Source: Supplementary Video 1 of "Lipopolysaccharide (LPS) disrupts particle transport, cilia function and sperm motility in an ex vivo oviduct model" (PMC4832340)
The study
The authors open pieces of cow oviduct (the ampulla, from diestrus slaughterhouse tracts), pin them in a dish, treat them with or without the bacterial endotoxin LPS, and examine bound sperm, particle transport, cilia and gene expression.

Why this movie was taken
It is the representative control (no LPS) example for the bound-sperm assay; Video 2 is its LPS counterpart. The ampulla was kept 2 h in HEPES buffer, then frozen-thawed, uncapacitated bull sperm were added. Buffer was changed at 30 and 60 min to remove unbound sperm; assay videos were taken 90 min after sperm addition. Single greyscale view, no fluorescent marker described, showing sperm bound to the ampulla epithelium. Methods give a 40x water-immersion objective, 37 °C, 100 frames per second for 10 s at 640 × 480 pixels; this file is smaller (284 × 233, 150 frames), so its cropping and playback timing are unsure. No clock or scale bar is visible in the frames seen.

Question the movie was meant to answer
How do sperm bound to untreated oviduct epithelium behave, and is each one motile or immotile?

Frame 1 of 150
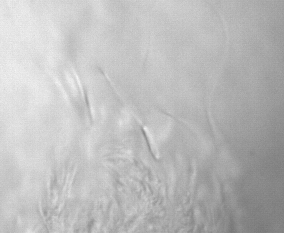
The oviduct lining is holding sperm head-down at its ciliated surface, with their tails free in the lumen. The ampulla's folded mucosa carries ciliated cells, whose beating moves fluid and eggs, and secretory cells that condition that fluid. From other work in cattle, seminal plasma proteins (BSPs) coating the sperm head attach to fucose-containing glycans and annexins on ciliated cells. Binding prolongs sperm life, and capacitation-related changes in the head and stronger flagellar beating help release it. These sperm were added uncapacitated, so they should favour adhesion, and two buffer changes should have removed most loose cells.

Fine, hair-like projections, probably cilia, fringe the epithelium in the lower part of the view. The clearest sperm has its head in sharp focus, apparently edge-on, with its tip toward this fringe and its thin flagellum trailing into the lumen. A second sperm lies beside it in a similar orientation but less sharply focused, and other faint curved lines are probably tails of further sperm.

The experiment asks whether each bound sperm still drives its flagellum without LPS. One frame cannot tell: a straight tail may be paused, dead or caught mid-beat, and even attachment must be tested by whether the head stays put.

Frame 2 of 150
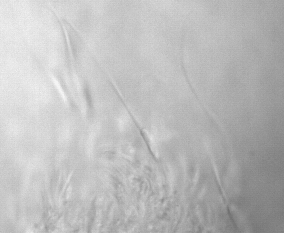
The central sperm stays held by its head while its flagellum moves, the first sign in this movie of a sperm that is bound and probably motile. Its head keeps nearly the same place and angle against the ciliated fringe, while its tail, partly out of focus before, now lies almost straight and sharp. Dynein motors sliding the axoneme's microtubules, fuelled by ATP, would bend the tail this way; with the head anchored, the thrust tugs on the attachment instead of carrying the cell off. The head's bright edge has also thinned, so it may be rocking slightly.

On the epithelium's right flank, two tails have changed shape, so two sperm are probably held there. The upper tail, S-shaped in frame 1, now leans over toward the central sperm. The lower one, which arched across the flank, now runs steeply down to what is probably a head low on the tissue. Beside the left pair, a curved tail has come into focus farther out in the lumen and probably belongs to one of them.

The fringe has also rearranged, consistent with beating cilia, so current could be pushing tails passively. Repeated bends travelling along a tail would settle that.

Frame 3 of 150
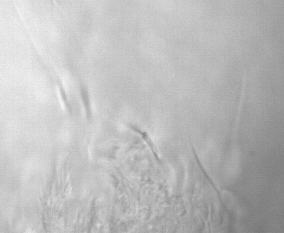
The central sperm is now bending its flagellum sharply just behind the head while the head stays attached, which is better evidence for active beating than a simple change in tail position. The head keeps almost the same place and angle against the epithelium, but the tail, nearly straight before, angles away at the neck and is soon lost from focus, so the bend probably also leaves the focal plane. A current should bend a tail more gradually, whereas dynein-driven sliding can create a tight bend near its base, where mammalian beats usually begin.

Both right-flank sperm have moved their tails: the upper one has swung back to nearly upright, while the lower one now leans toward the central sperm with its base still low on the flank. The left pair's blurred heads barely move while a nearby tail, probably belonging to one of them, shifts outward.

Several tails lean the same way, so ciliary flow may still contribute. Reversal of the central bend would strengthen the case for beating.

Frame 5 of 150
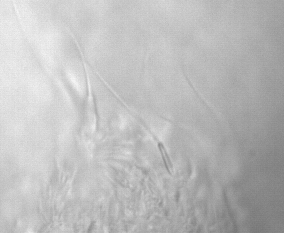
The central sperm stays tethered, but its attachment now looks compliant. Its neck first holds still, then the head moves about half a head length deeper toward the ciliated fringe and tips steeper. A head-down sperm beating its tail should press itself into the epithelium, which fits this direction. In cattle, sperm are known to bind to the cilia themselves (PMC7536416), so a ciliary stroke could also carry the head. The left pair shift in roughly the same direction in the same step, favouring a shared push from cilia, fluid or tissue movement.

The central flagellum straightens from its sharp neck bend into a long, focused line, yet still leans the same way. The awaited reversal has not appeared, so active beating remains likely but unproven.

The inner sperm of the left pair comes into focus with its tail bending gently away from the head, while its partner blurs. On the right flank, the upper tail stands upright in an S-shape at frame 4 and leans over again at frame 5. Opposite bends in one flagellum are expected of a dynein-driven wave, so that sperm is probably motile. Strands of the fringe rearrange, consistent with beating cilia.

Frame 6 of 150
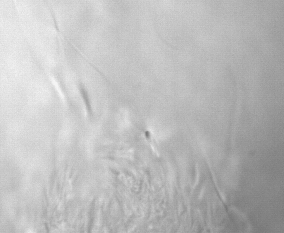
The central sperm rides back out from the epithelium without coming free, so its tether seems to allow back-and-forth movement. Its head retreats about half a head length, roughly undoing the earlier inward shift, and tilts or rolls as its even outline is lost. Steady flagellar thrust into the epithelium would not pull it back; a varying load would, either from the stroke and return of the cilia it is bound to or from the phases of its own beat.

The left pair move outward in nearly the same direction, pointing again to a shared drive. Some features of the fringe between them and the central sperm hardly move, so bulk tissue movement, which I allowed at frame 5, now looks less likely than ciliary beating or the flow it creates.

The central tail is mostly out of focus, and what remains still leans the same way, so its own beating stays unproven. The two right-flank sperm move differently: the upper tail swings from leaning back to upright, while the lower one sharpens along the flank near its base. Their tails did not lean together, which hints that each beats independently.

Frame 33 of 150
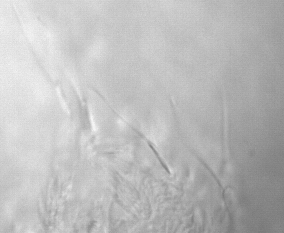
The adhesion lasts: after many cycles the central sperm and the left pair are still held head-down at the same sites, and none has detached or crept along the epithelium. The central head's deeper position now is just one extreme of its recurring in-and-out swing.

The central flagellum repeatedly goes from arching sharply at the neck to nearly straight while the head rolls between broad and edge-on. Such recurrent basal bending strengthens the case for a live, beating sperm, although every clear bend is still to the same side. The left pair seem to reverse outward slightly before the central head, so one simultaneous push fits poorly; cilia beating with a phase lag, or each sperm's own beat, could explain it.

On the right, one tail stands upright while another curves down to the flank. The upright tail keeps returning to this pose about every three frames, often S-shaped, as at frames 10, 13, 28 and 31. The central head takes nearly five frames per swing. This upper right sperm therefore keeps a rhythm of its own, which fits active beating better than one shared current.

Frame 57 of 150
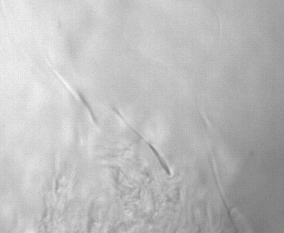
The epithelium is still holding the same sperm, with no sign of adhesion weakening. At its deepest point the central head returns to almost the spot it occupied many beats ago, so its tether gives and recoils without slipping. The outer left sperm and the upright right-hand tail are not evident at this instant, but both were seen within the same cycle, so they have left focus rather than detached.

The central and inner left heads swing out and back with the same period, about 4.7 frames, the left apparently slightly ahead. Phase-lagged cilia beneath them could pace this, though coupled flagellar rhythms could too. The tails fit shared flow less well: the left pair splay apart and realign, and the central flagellum arches once as its head moves out and bends sharply again just before it moves in. Passive trailing should not bend it the same way on both strokes, so dynein-driven beating is the better explanation, although few frames sample each cycle. No opposite bend has appeared; its beat may be asymmetric, or partly hidden by its tilt.

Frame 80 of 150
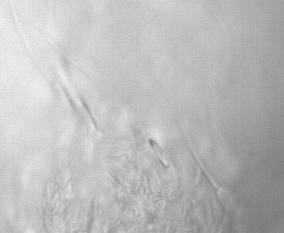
The ampulla still holds all the sperm I have followed, so the bond is outlasting many more cycles of pulling. The central head stays within its earlier range of swing. The outer left sperm and the upright right-hand tail both reappear, confirming that they had left focus rather than detached.

The central flagellum now shows motion that the tether cannot easily explain: it goes from a sharp neck bend to nearly straight while the head hardly shifts. This favours dynein-driven bending over towing by cilia, and the sperm is probably motile. Head rolling does not reliably hide the tail: at frame 62 the turned head carries a long arched flagellum in view, while at frame 80 a similar head shows almost none. The missing opposite bend therefore remains unexplained.

On the right, the upper tail is S-shaped at frame 60 and keeps returning upright about every three frames. From frame 62 to 73 a loose particle beside it drifts outward into the lumen, about 0.4 head lengths per frame, with some sideways wobble. The fluid thus carries the particle mainly one way while the tail swings back and forth, which suggests the tail is driving itself.

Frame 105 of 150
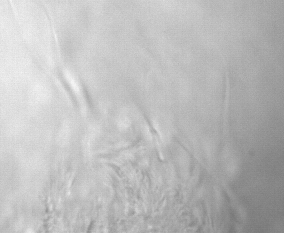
The epithelium still holds every sperm I have been following, after many more beat cycles. The central head keeps swinging within its earlier range, about once every 4.7 frames. In frame order it tends to step outward faster than it sinks back. A ciliary stroke with a fast and a slow phase could do this, but so few frames per cycle make the timing uncertain.

The best new evidence for motility is on the right flank, where two tails are clearly visible together, confirming two sperm there. The upright tail swings from vertical to strongly leaning and at frames 100 and 103 curves in opposite directions along its length. At both moments the lower sperm's tail is separately visible, so the S-shape belongs to one flagellum. Opposing bends in one flagellum are expected of a dynein-driven wave and are hard for a simple current to impose, so this sperm is probably motile.

The central flagellum again straightens from an arch while its head barely shifts, still without an opposite bend.

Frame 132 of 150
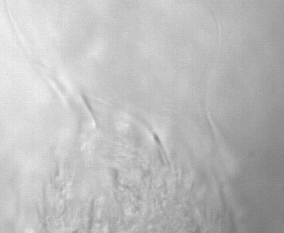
The oviduct still holds the same sperm, and their flagella give strong signs that they are driving themselves. The central flagellum folds sharply at the neck; a frame later the bend lies farther along the tail while the head hardly moves, and then the tail runs straight as the head sinks toward the cilia. A bend leaving the neck is what a dynein-driven wave should produce, and the test I set at frame 2. With fewer than five frames per beat, however, successive shapes may come from different phases, so the travel is suggestive rather than proven.

On the right flank, the upright tail takes an S-shape twice more, strengthening the evidence for its motility. Its pattern repeats about every 2.9 frames and its lower neighbour's about every 3.6, whereas the central and inner left sperm share a period near 4.7. One shared current would not easily set these rhythms, though separate ciliary patches might; a patch of cilia below the central and left sperm moves at almost their pace. The adhesion therefore appears to hold live, beating sperm; the blurred outer left sperm is the least certain.

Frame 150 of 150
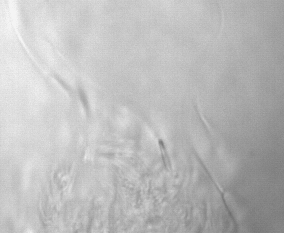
The oviduct ends the movie still holding live, beating sperm, and no sperm I followed has detached. The right flank adds the best evidence yet. The lower sperm there shows what looks like its rounded head, and its neck stays nearly in place while its flagellum goes from strongly leaning to upright and back within about three frames. Its tail also curves both ways near the neck, sagging at frame 134 but arching at frame 148. This links opposite bends to one cell, as expected when dynein activity alternates between sides of the axoneme. At frame 149 the lower flagellum stands upright beside its neighbour's, and at frame 143 the neighbour's S-shaped tail is separate from it, so both cells on this flank are probably beating.

The central sperm again folds at the neck, straightens as its head sinks and begins another arch, always toward the same side, so its beat is probably asymmetric.

Without LPS, the bond appears compliant, durable and compatible with motility, at least over this short recording. The outer left sperm remains uncertain, and the adhesion molecules and capacitation state cannot be read here.

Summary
The ampulla epithelium holds sperm by their heads at its ciliated surface, leaving their flagella free to beat. In cattle, other work attributes this bond to seminal plasma proteins on the sperm head and receptors on ciliated cells (PMC7536416, PMC12278443); the movie cannot show those molecules. From frames 1 to 6 the central head moves in and out by about half a head length, so the tether gives and recoils. This recurs about every 4.7 frames, roughly 32 apparent cycles. The average sites of the central, inner left and lower right sperm shift by only a few hundredths of a head length between the first and last thirds of the movie. Apparent losses are explained by focus, and no sperm visibly detaches. Evidence for dynein-driven beating comes from S-shaped bends in the upper right flagellum from frame 1 onward, shape changes of the central flagellum while its head hardly shifts (80, 105), and opposite bends in the lower right sperm (134, 148). Cilia probably add to the head movement. Real times are unknown because playback speed is unsure, and with three to five frames per cycle the apparent rhythms and wave directions could be sampling artefacts.

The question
The movie answers this partly. Sperm on untreated epithelium stay attached head-down while their flagella move, throughout frames 1 to 150. The central sperm is very probably motile: its neck bend forms and straightens repeatedly, sometimes with little head movement (80, 105, 129 to 130). Both right-flank sperm are probably motile: the upper flagellum shows S-shapes (1, 4, 10, 100, 129, 143) at its own rhythm, and the lower one's curvature reverses (134, 148). The inner left sperm is probably motile, although its head keeps pace with the central one; the blurred outer left one cannot be scored. None is clearly immotile. A few cells cannot give a motile fraction, and this movie alone cannot show any LPS effect.

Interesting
1. The tether is elastic. The central head swings yet returns to its site, as if bound to flexible cilia rather than a rigid surface. This could spread the load on the bonds. I am confident of the recoil, but not of its cause. Tracking heads and labelled cilia at high speed, with ciliary or flagellar beating stopped separately, would test it.

2. Some sperm keep their own rhythm and two share one. The upper right tail repeats every 2.9 frames and the lower right sperm every 3.6, but the central and inner left heads both repeat every 4.7, and a ciliary patch below them every 4.8. The right-hand sperm probably beat independently, while the central pair may be paced by cilia or coupled through fluid. I am confident that the apparent periods differ, but not of true beat rates: if every recorded frame was kept they would be about 21 to 35 per second, and if frames were dropped they may be aliased. The original-rate recording and beads marking local flow would help.

3. The central flagellum arches clearly only to one side. Asymmetric beating can accompany raised flagellar calcium, and in pig sperm hyperactivation is enough to cause release from oviduct glycans (PMC9019019), but a tilted beat plane or the tether itself could look the same here. The one-sided view is fairly secure, its meaning is not. Three-dimensional imaging with a calcium indicator, comparing bound and free sperm, would separate these.

